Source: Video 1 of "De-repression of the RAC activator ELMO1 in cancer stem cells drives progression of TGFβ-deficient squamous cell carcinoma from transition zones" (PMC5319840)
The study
The authors use mice lacking the TGFβ receptor gene Tgfbr2 in Keratin 14-expressing epithelia, which develop squamous cell carcinoma (SCC) at the anorectal transition zone. They isolate CD34+ tumour cells from these carcinomas, grow them as cell lines, and study ELMO1, part of a complex that activates the small GTPase RAC.

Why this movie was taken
It is an in vitro wound healing assay on cultured Tgfbr2-knockout CD34+ SCC cells. Cells were grown to 90–95% confluence in a culture insert, and removing the insert left a cell-free gap (the wound). Three labelled panels: top left, SHO2 (control shRNA); top right, Elmo1 shRNA#2 (Elmo1 knockdown); bottom left, Elmo1 shRNA#2 + ELMO1* (knockdown cells also given an ELMO1 version that this shRNA does not recognise). The bottom right quadrant is empty. Transmitted-light greyscale images, 10x objective, no fluorescent marker shown. One image every 10 min for 10 hr; the clock in each panel runs from 00:00 to 10:03 (hours:minutes). No scale bar is given.

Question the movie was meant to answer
Does changing Elmo1 expression affect how these cells migrate into the gap, and how do the three conditions compare?

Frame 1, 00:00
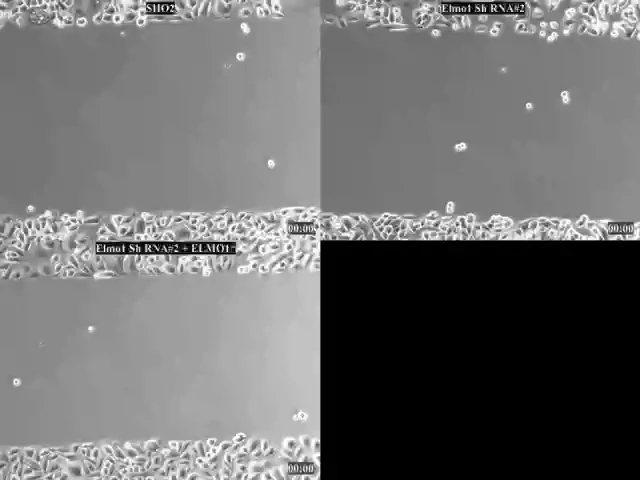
These are sheets of squamous carcinoma cells that have just been given free space, and they have not yet moved into it. In all three conditions the two facing margins are still nearly straight, as the insert wall left them, a few edge cells lie stretched along the border, and no broad protrusions into the gap can be made out. Cells behind are mostly crowded, but part of the upper knockdown margin consists of separate round cells, so these sheets do not all start equally cohesive. The few round, bright cells in the gap are probably loose or poorly attached, not migrants.

In other cells, free space lets edge cells polarise. ELMO1 bound to a DOCK-family protein loads RAC with GTP, RAC drives branched actin assembly through WAVE and Arp2/3, and the resulting lamellipodium adheres and pulls the cell forward. These cells lack Tgfbr2, so they cannot signal normally through the TGFβ receptor, and any movement must rely on other inputs.

The experiment asks whether that movement needs ELMO1. If it does, knockdown should slow the advance, and shRNA-resistant ELMO1 should restore it, arguing against an off-target effect. The starting gaps are not identical: the knockdown gap is about 4% and the rescue gap about 13% narrower than the control, so the distance each margin advances is a fairer measure than closure alone. Proliferation could also contribute over 10 hours.

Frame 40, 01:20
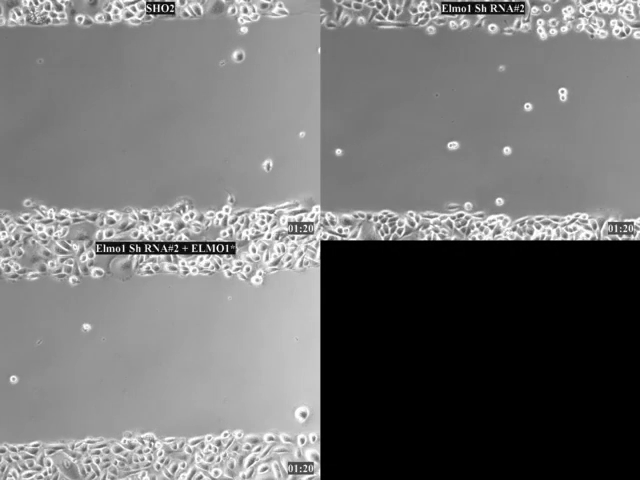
The sheets are starting to respond, mostly by edge cells spreading rather than by real advance. In the control, the lower margin has become ragged since 00:00, with a few cells pushing thin, flattened fronts into the gap. The rescue shows a broad, fan-shaped cell at its upper edge and a slightly uneven lower edge. This shape fits RAC-driven lamellipodia, though the movie does not report RAC activity. The knockdown margins remain smoother and have barely moved, but the difference is still small.

Some isolated cells differ too. At least two in the control gap and one in the rescue have enlarged and flattened, so they are attached and spreading, which corrects my earlier view of them as loose bystanders. Most of those within the knockdown gap, including several that appeared after the start and probably settled from the medium, stay round. One is an exception: in a pair lying just off the lower knockdown margin, one partner flattens and elongates within the first hour, so spreading is not abolished. Weaker spreading without ELMO1 could explain the rest, but later settling or poorer viability could as well, and the numbers are few.

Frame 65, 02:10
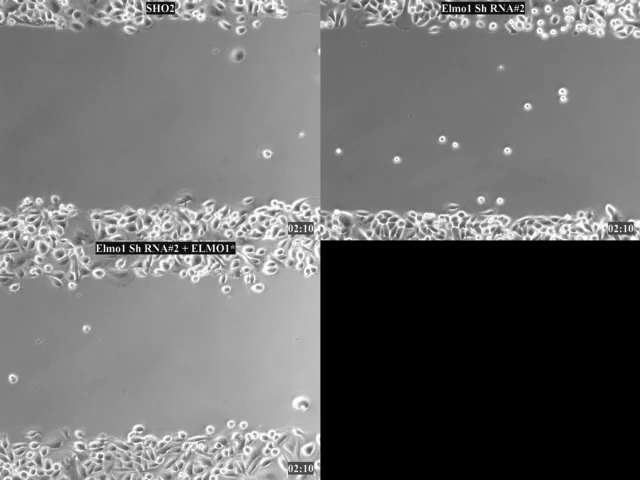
Control and rescue cells have moved from spreading to real migration, mostly by individual cells loosening from the sheet rather than as an unbroken front. In the control, cells along the lower margin have stepped forward and spaces have opened behind them. In the rescue, compact cells have come off both margins, while the broad fan-shaped cell has advanced only slightly, so large lamellipodia are not the main form of movement here. Isolated cells in these two gaps also shift position, which suggests motility that needs no neighbours.

The lower knockdown sheet stays tightly packed and its margin has hardly moved, apart from one elongated cell now protruding from it. The upper margin has hardly moved either, although part of it is made of round cells that do not touch one another. Most isolated knockdown cells remain round; a joined pair has separated, perhaps after division or simply by letting go.

Rescue resembling control supports a specific need for ELMO1, probably through RAC-driven protrusion. Stronger cell–cell cohesion cannot be the whole explanation for the knockdown, because separate cells stay put too. Weaker attachment could contribute, but it is not measured here.

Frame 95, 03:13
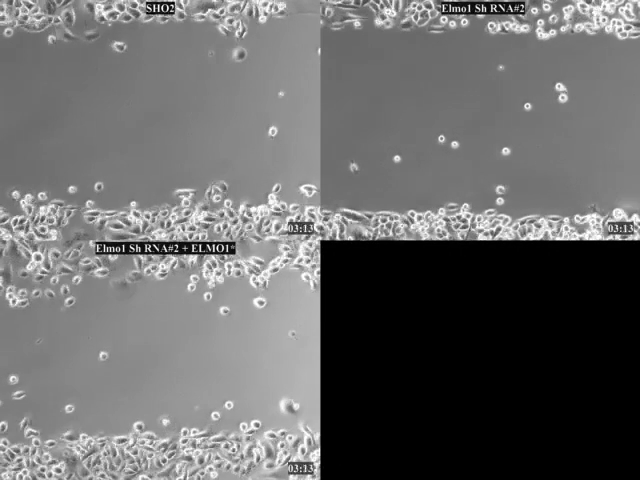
Control and rescue cells keep dispersing into the gap one by one, now well ahead of the sheets. In the rescue, a loose group leaves the upper margin and single cells leave the lower one, with bare space opening behind them. Control cells do the same, mainly from the lower margin, and one has come off the upper. These leaders stay compact, so they probably crawl on small protrusions after weakening neighbour contacts. The rescue's fan-shaped cell barely advances and its edge has faded, so broad spreading is not driving this movement. An isolated rescue cell drifts steadily across the gap, so locomotion does not depend on push from the sheet.

Knockdown margins are almost stationary, yet their cells can still protrude: at one end of the lower margin a cell spreads a broad, thin veil into the gap without leaving. Two isolated knockdown cells also move. One travels about two cell diameters and becomes irregular, nearly as far as an isolated control cell in the same hour, and another near the lower margin moves up against a neighbour and past it. Motility is therefore reduced, not abolished, perhaps through residual ELMO1 or other RAC activators. What seems rarer is starting to move, rather than speed once moving.

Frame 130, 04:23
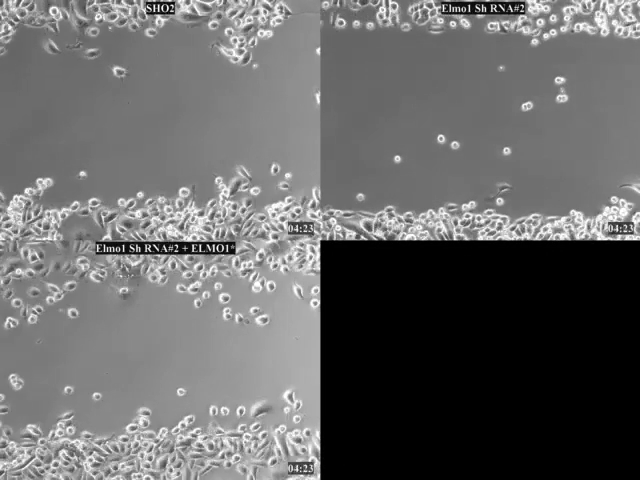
Control and rescue cells keep invading the gap by loose dispersal, and in the control this now includes a group: cells stream from the upper margin until they touch the flattened isolated cell ahead of them, and together they form a cluster whose foremost member never left the sheet. Rescue leaders from the upper margin have gained roughly one to two more cell diameters, with bare space among them. Direction is less uniform than speed, because an isolated control cell crawled back toward the lower sheet, so motility alone does not guarantee closure.

In the knockdown, most isolated cells stayed in place for 70 minutes, although one travelled to near the lower margin and another flattened, elongated and began to trail a thin strand back toward the sheet. At least two stationary cells became tight doublets, most likely by division. That weakens my earlier suggestion of poor viability for these cells: they can probably cycle yet fail to spread or crawl, which fits deficient RAC-driven protrusion or adhesion. The round cells that have done neither could still be unhealthy. The lower margin now bulges at one end, with an elongated cell ahead of it, so knockdown delays sheet exit without blocking it everywhere.

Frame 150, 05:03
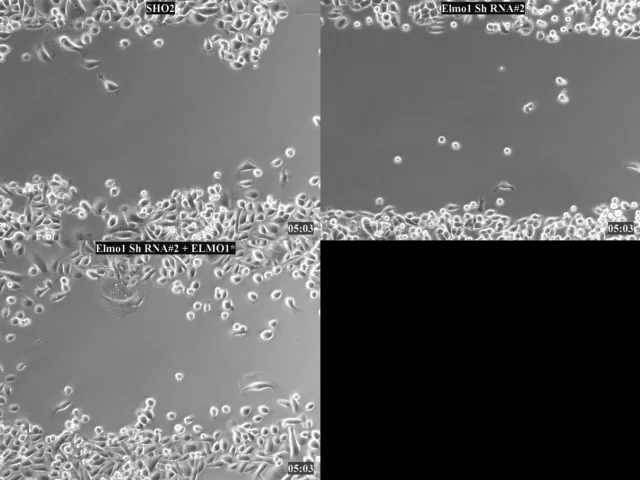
Control and rescue cells keep dispersing, and some rescue cells now drive broad, thin lamellae. The fan-shaped cell at the upper margin has extended a wide veil beyond its dense, curved body, and a cell near the lower margin has crawled about a cell length into the gap behind a crescent-shaped lamella. This shape fits Arp2/3-dependent actin growth downstream of ELMO1–RAC, though neither is measured. I dismissed broad spreading too firmly: compact cells remain the majority, but some large-lamella cells do advance. A small rescue cluster in the gap also came apart into single cells, so contacts release readily.

In the control, the upper cluster has grown looser and larger, and a lone cell has moved deeper with a drawn-out tail, a sign of polarised crawling.

Knockdown margins have barely moved. The doublets are becoming irregular without travelling, as daughters re-spreading after division might, while most single cells stay round and still. The elongated cell ahead of the bulge did advance by about two cell diameters, so the block remains incomplete. Another elongated cell now stretches a strand back to a flat, dark foot at the lower margin while its body stays in place.

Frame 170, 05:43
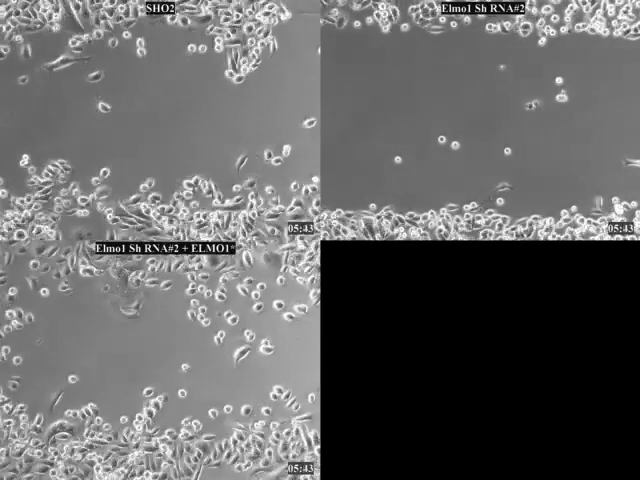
Control and rescue cells keep advancing, and the rescue shows that a broad lamella is a passing state rather than a requirement for travel. The cell that led with a crescent-shaped lamella kept a thin one to about 05:23 and then drew it in, yet moved just as far in the second half of the interval, as a compact, tapered cell, as in the first. The fan-shaped cell's veil also shrank, leaving its body only slightly ahead. Probably RAC-driven protrusion alternates with contraction, so my last note tied large lamellae too closely to advance.

In the control, the lone polarised cell crawled steadily onward, often trailing a thin tail, and a second followed the same way. The upper cluster lengthened into the gap, and groups at the lower margin moved forward while still touching, so control invasion mixes single and collective movement.

Most isolated knockdown cells stayed fixed and round. The strand between the lower margin and the elongated cell ahead thinned as its flat foot narrowed, while the cell body hardly moved: protrusion without net advance, perhaps from weak traction.

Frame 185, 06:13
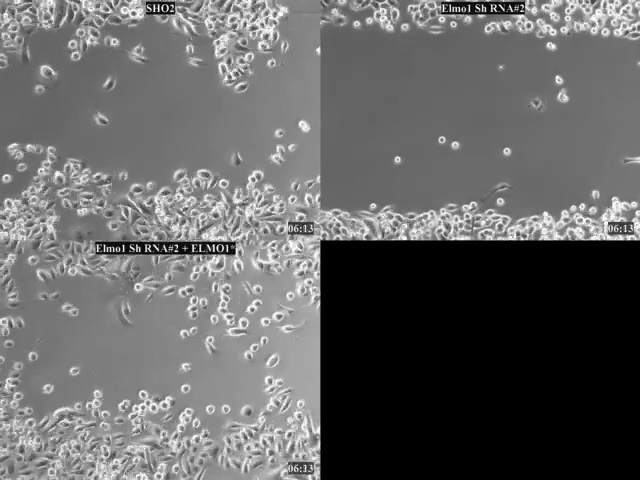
Control and rescue cells keep filling the gap, and several now change shape before or during travel, so their crawling stays plastic. In the rescue, the fan-shaped cell loses its broad front and becomes a slender cell pointing into the gap, with its tip only slightly farther out. A spindle cell ahead of the lower margin shortens into a compact one as it moves inward, probably by actomyosin pulling in its rear. The former crescent-lamella cell crawls on toward the opposite sheet and is now among cells that left that side, so it is persistent.

In the control, the lone polarised cell moves on and the lower groups loosen. One isolated, bright, round cell becomes a pair, probably by division, so proliferation may add some cells.

Most isolated knockdown cells stay fixed. The elongated cell's process shortens without moving its body, again suggesting weak traction. Yet one cell edges away from each margin, so knockdown makes exit rare rather than impossible.

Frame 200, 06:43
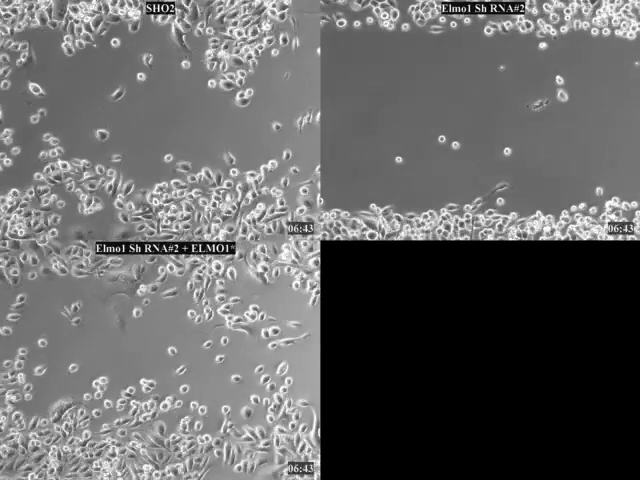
Control and rescue cells keep crawling independently, and the control gap is now narrowed by cells coming from both sides, each changing shape to move. One control spindle ahead of the upper margin stretches lengthwise, then within ten minutes, by 06:43, becomes a bright, round cell slightly farther out. That fits rounding for mitosis, though a strong contraction of its rear would look similar. The lone polarised cell advances steadily, while another rounds up as it heads toward the lower sheet. The bright pair flattens into elongated cells, supporting division followed by re-spreading. Bare space widens inside the lower sheet as its front cells move on, so dispersal redistributes cells as well as adding area.

In the rescue, upper-side cells penetrate farther toward the lower sheet. The slender former fan cell fades while a compact cell appears beside it; whether this is its retracted body or a neighbour is unclear.

Knockdown margins stay put and four round cells are fixed. The flattened, irregular pair that came from the 04:23 doublet elongates in place, and another cell slips only about a cell width along the upper margin. One cell at the lower margin stretches out along the strand of the elongated cell, the first sign that it may leave.

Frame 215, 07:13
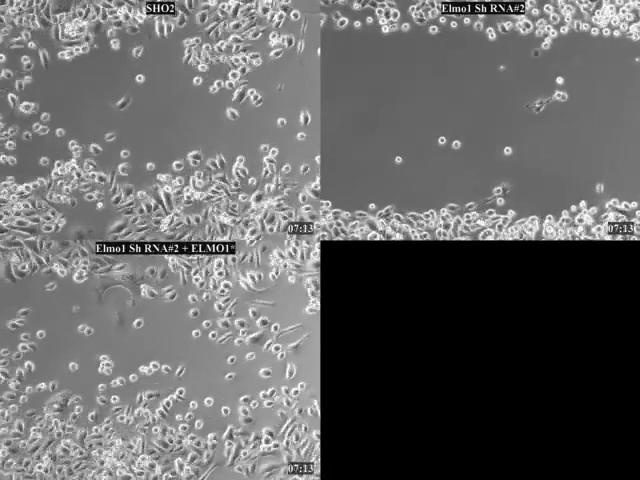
Control and rescue cells keep invading, and small groups now advance while touching, so loosened contacts need not mean solitary travel. In the rescue, a cluster of three or four cells from the lower side moves steadily inward by one to two cell diameters, and nearby cells form a loose chain, perhaps joined by one arriving from the upper side. At the fan-shaped cell's site a thin, curved edge lengthens, bowed back toward the sheet rather than into the gap. It may be the rim of a very flat cell, but I cannot tell.

In the control, the upper group's leader pulls away, and one cell leaves the lower margin while two others move back toward it, so direction remains loose even where motility is intact. A bright, round control cell near the upper margin stays in place and becomes a tight doublet by 07:03, most likely by division.

Four isolated knockdown cells have not moved, and the irregular pair reaches out to touch a neighbour. Yet one cell leaves the lower margin and crawls about two cell diameters, along the path of the elongated cell's strand, until it sits beside that cell, which has shortened. Knockdown cells can therefore protrude, contract and sometimes travel; probably what fails in most is starting or sustaining movement.

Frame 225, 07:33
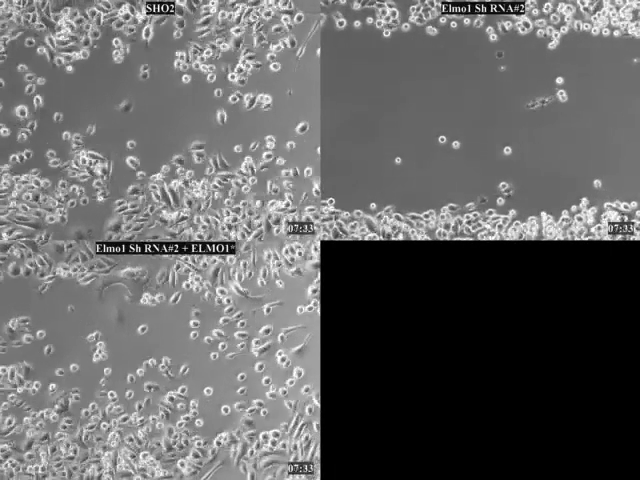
Control cells keep dividing inside the gap while others keep crawling. The isolated, bright, round cell that formed from a spindle by 06:43 has stayed round in the same place; it now elongates and within 20 minutes becomes two touching cells. Roughly half an hour of rounding followed by a split fits mitosis, so that earlier rounding was preparation to divide rather than a crawling step. The birth adds a cell but little distance, so crawling still does most of the invading. The flattened control cell deep in the gap barely moves.

In the rescue, the small cluster advances one to two cell diameters and stretches into a column, while a pair ahead appears to drop back and meet it. The nearby chain bunches, then scatters, so these contacts are transient.

Four isolated knockdown cells stay fixed. The process from the irregular pair, which had reached a neighbouring doublet, shortens without pulling either far, again consistent with weak or short-lived adhesion rather than absent protrusion. The cell that crawled off the lower margin stays beside the elongated cell.

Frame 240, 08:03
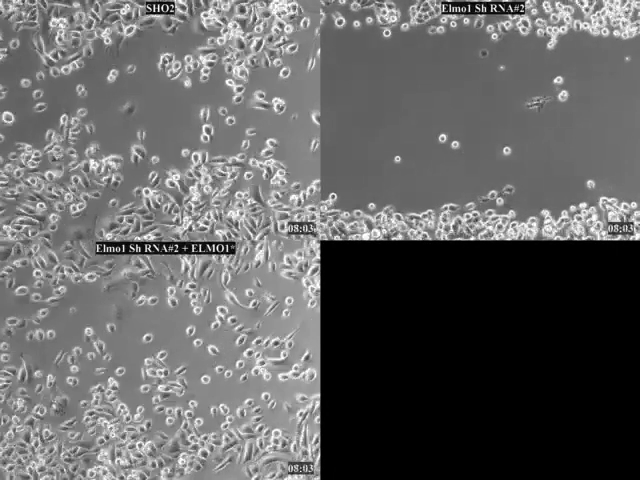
Control cells from opposite sheets now come close to bridging the gap by independent crawling. One cell from the upper side holds its depth while a cell or pair leaves the lower margin and climbs to sit just below it, so a short line forms between the fronts. At the other end of the lower sheet, a loose group lengthens inward by about two cell diameters. Two neighbouring cells stretch into spindles for about 20 minutes and then appear compact again, which fits a quick cycle of protrusion and contraction.

Rescue cells keep mixing. The small column loosens without gaining much depth, while another lower-side group forms. The fan-shaped cell's thin edge fades, making inert residue less likely.

Four isolated knockdown cells remain fixed. The cell that had crawled off the lower margin flattens beside the elongated cell, then retreats by about a cell diameter toward the sheet, giving back part of its advance. The irregular pair changes outline in place. Spreading and even travel can therefore occur, probably through residual ELMO1 or other RAC activators, but they do not accumulate into invasion.

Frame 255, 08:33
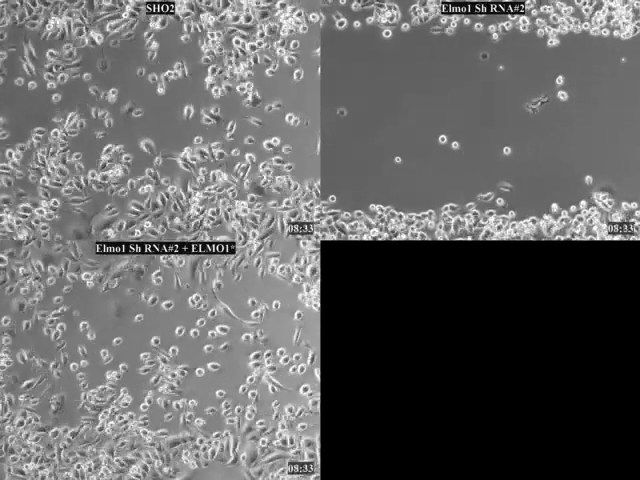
Control cells almost close the gap by crawling independently, but the contacts between fronts do not hold. The short line of cells between the sheets broke up within about ten minutes, and its members scattered sideways, so my "bridge" was a chance meeting rather than a junction. Elsewhere, cells from both margins now lie within a few cell diameters of each other. An upper group strings out into a loose chain, and a lone cell near the lower sheet tapers behind a broad front, then stalls: polarity alone does not ensure travel.

Rescue cells are scattered across almost the whole gap. One very long, curved cell on the upper side stretches inward, probably with its rear still anchored.

Four isolated knockdown cells remain fixed. At one end of the lower margin, cells push out a broad, thin lamella from about 08:23, yet the bodies behind it hardly follow, so large protrusions can form after knockdown without invasion. Beside the elongated cell, flattened cells shift by at most about a cell width, and the irregular pair again reshapes in place. A dim round body that suddenly appears in the gap is probably a floating cell, not a migrant.

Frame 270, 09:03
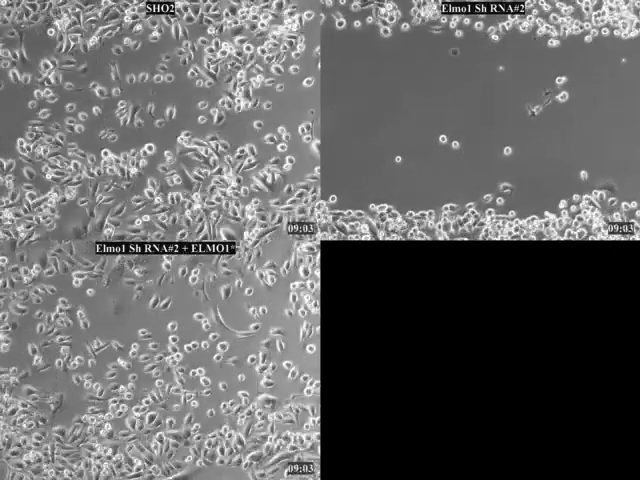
Control cells keep filling the gap by crawling while some probably pause to divide. The lone tapered cell near the lower sheet rounds up within ten minutes, then brightens without moving. This fits mitotic rounding, though no split is visible yet. I read its stall as polarity failing to produce travel, but preparation for division now explains it at least as well. Other control cells gather mid-gap as a loose row of spindles, and cells re-enter bare space inside the lower sheet, so crawling is not purely gap-directed.

Rescue cells spread more evenly as the lower-side group loosens. The long curved cell bows further while its front gains about one cell diameter. The strand behind it thins to a faint line, so an anchored rear is possible but not certain.

Four isolated knockdown cells remain fixed. The irregular pair draws out into two flattened parts, one reaching toward the neighbouring doublet, as its two cells begin to come apart. The broad lamella at the lower margin persists without its cells moving in. One cell near the lower margin shifts slightly inward. The dim round body drifts sideways and another vanishes, supporting floating cells.

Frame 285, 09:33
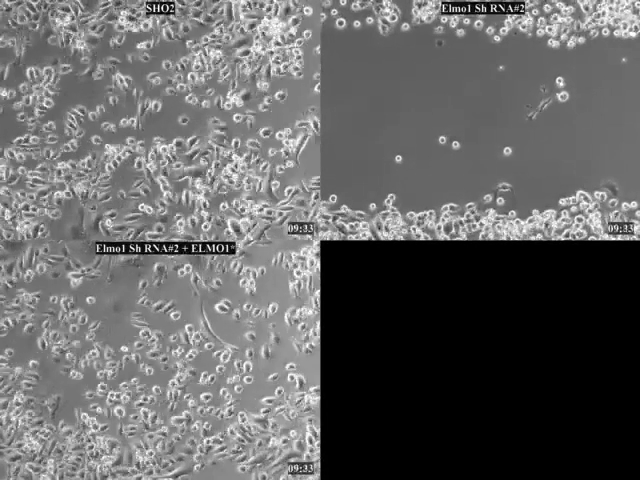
Control cells now meet across part of the gap, as a stacked column joins an upper-side group to the lower sheet at one end. It tightens within ten minutes, then loosens as a small cluster gathers beside it. Contacts remain fluid and bare patches persist, so this is crowding rather than a sealed epithelial front. The bright, round control cell stays round to about 09:23 but can no longer be followed securely, so its division stays unconfirmed.

Rescue cells keep redistributing. The long curved cell straightens and swings its tip about two cell diameters deeper, while the compact body by its old tip no longer sits there, so part of that shape may have been a neighbour. Its thin rear still appears anchored.

Four isolated knockdown cells remain fixed. The irregular pair narrows into a slender, aligned form without travelling, and one cell edges about a diameter from the lower margin. A round cell that had drifted ahead of that margin trails a thin strand back toward it at 09:23 and is gone from its place by 09:33, probably detached or pulled back to the sheet. Weak adhesion could therefore contribute alongside deficient RAC-driven protrusion.

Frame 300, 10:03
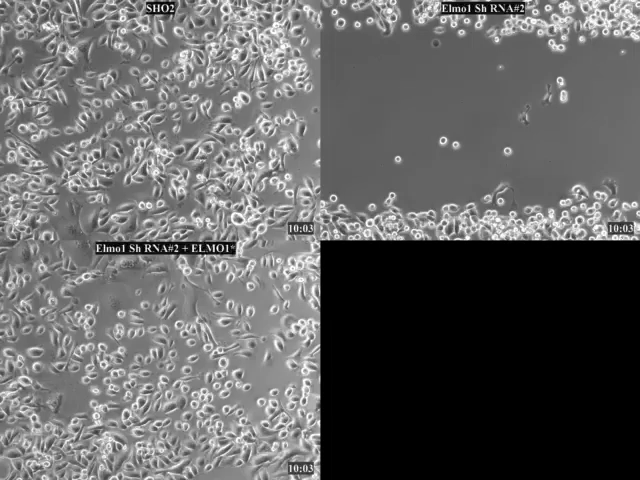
Control and rescue cells end the 10 hours dispersed across the former gap, whereas most of the knockdown gap is still open, its margins almost where they started. A rough automated count finds about 200 cell bodies in the control gap and 180 in the rescue, against about 30 in the knockdown. Spindle and compact control cells now mix across the midline, but bare patches remain, so they have populated the gap without sealing it. The rescue is similarly filled. Its long curved cell stays put until about 09:43, then gives way to several short spindles along its path. Either it retracted or neighbours aligned along it.

The knockdown's irregular pair finally separates into two bodies, each only a few cell diameters from where the pair arose. Beside them, a body that has been a tight doublet for hours lengthens again, so this is more likely two daughters rearranging than a new division. Four other isolated cells stay fixed. Near the lower margin, flattened cells reshape but gain little ground.

Rescue by resistant ELMO1 therefore supports a specific role in migration, probably through RAC-driven protrusion and productive adhesion. The earlier doublets did little to fill the knockdown gap, so crawling seems to be the main deficit, though neither RAC activity nor adhesion was measured.

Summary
Free space prompts these Tgfbr2-deficient carcinoma cells to leave their sheets and crawl. In other cells, ELMO1 with a DOCK protein activates RAC, which drives actin-based protrusion; this movie shows only the resulting behaviour. At 00:00 all three conditions had nearly straight margins. By 01:20 control and rescue edge cells were spreading, and by 02:10 they were detaching. Through 04:23 and 06:43 they dispersed as single cells and loose, short-lived groups, switching between compact, spindle and broad-lamella shapes. Some control cells divided in the gap (about 06:13, 07:03 and 07:33), but crawling appeared to do most of the invading. Fronts came close by 08:03–08:33, and by 10:03 both gaps were populated, with bare patches rather than a sealed epithelium. Knockdown margins advanced by little more than a cell diameter. Most isolated knockdown cells stayed round and fixed, although a few crawled at control-like speed, spread or probably divided, and cells at the lower margin extended broad lamellae (about 02:33 and from 08:23). The block was strong but incomplete.

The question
Yes: lowering Elmo1 strongly reduces migration into the gap, and shRNA-resistant ELMO1 restores it to roughly control behaviour. The difference is small at 01:20, visible by 03:13, clear by 04:23 and unmistakable at 06:43, 08:03 and 10:03. By a rough automated count, about 200 cell bodies lie in the control gap at the end, 180 in the rescue and 30 in the knockdown. The rescue gap started about 13% narrower, but its cells travelled far from both margins, so gap width does not explain the result. The movie answers the comparison clearly for these fields. It answers the mechanism only partly: it shows one field per condition and one shRNA, and does not measure ELMO1 level, RAC activity, adhesion or proliferation.

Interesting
1. Motile cells scatter and open bare spaces behind them (02:10, 06:43), despite lacking Tgfbr2. Cell–cell contacts may be weak, or loosened by signals other than TGFβ. The scattering is certain, the cause is not. Stronger cohesion cannot fully explain the knockdown, because separate round cells at its upper margin also stay put. Test: E-cadherin imaging, and inhibition of EGFR or MET.

2. Knockdown seems to make movement rare rather than slow. Three knockdown cells covered roughly two and a half to three cell diameters per hour while moving (02:20, 02:10–03:33, 06:43–07:23), much like individual control and rescue cells, and one of them then retreated. ELMO1 may mainly help cells start or sustain movement. Confidence is low to moderate: the numbers are tiny, residual ELMO1 may differ between cells, and four cells that stayed perfectly round for over seven hours may be unhealthy. By comparison, fibroblasts without Rac still spread but migrate more than five times slower and fail to close wounds [PMC3817791]. Test: track sparsely plated cells with a viability dye, RAC biosensor, paxillin imaging and traction force microscopy.

3. Some knockdown cells become tight doublets (03:23, 04:23) without closing the gap, and one doublet later flattened and slowly parted (09:03–10:03), so the cell cycle may continue while crawling fails. Confidence is moderate, as no nuclei are marked. Test: histone-reporter imaging with EdU, and the wound assay with proliferation blocked.

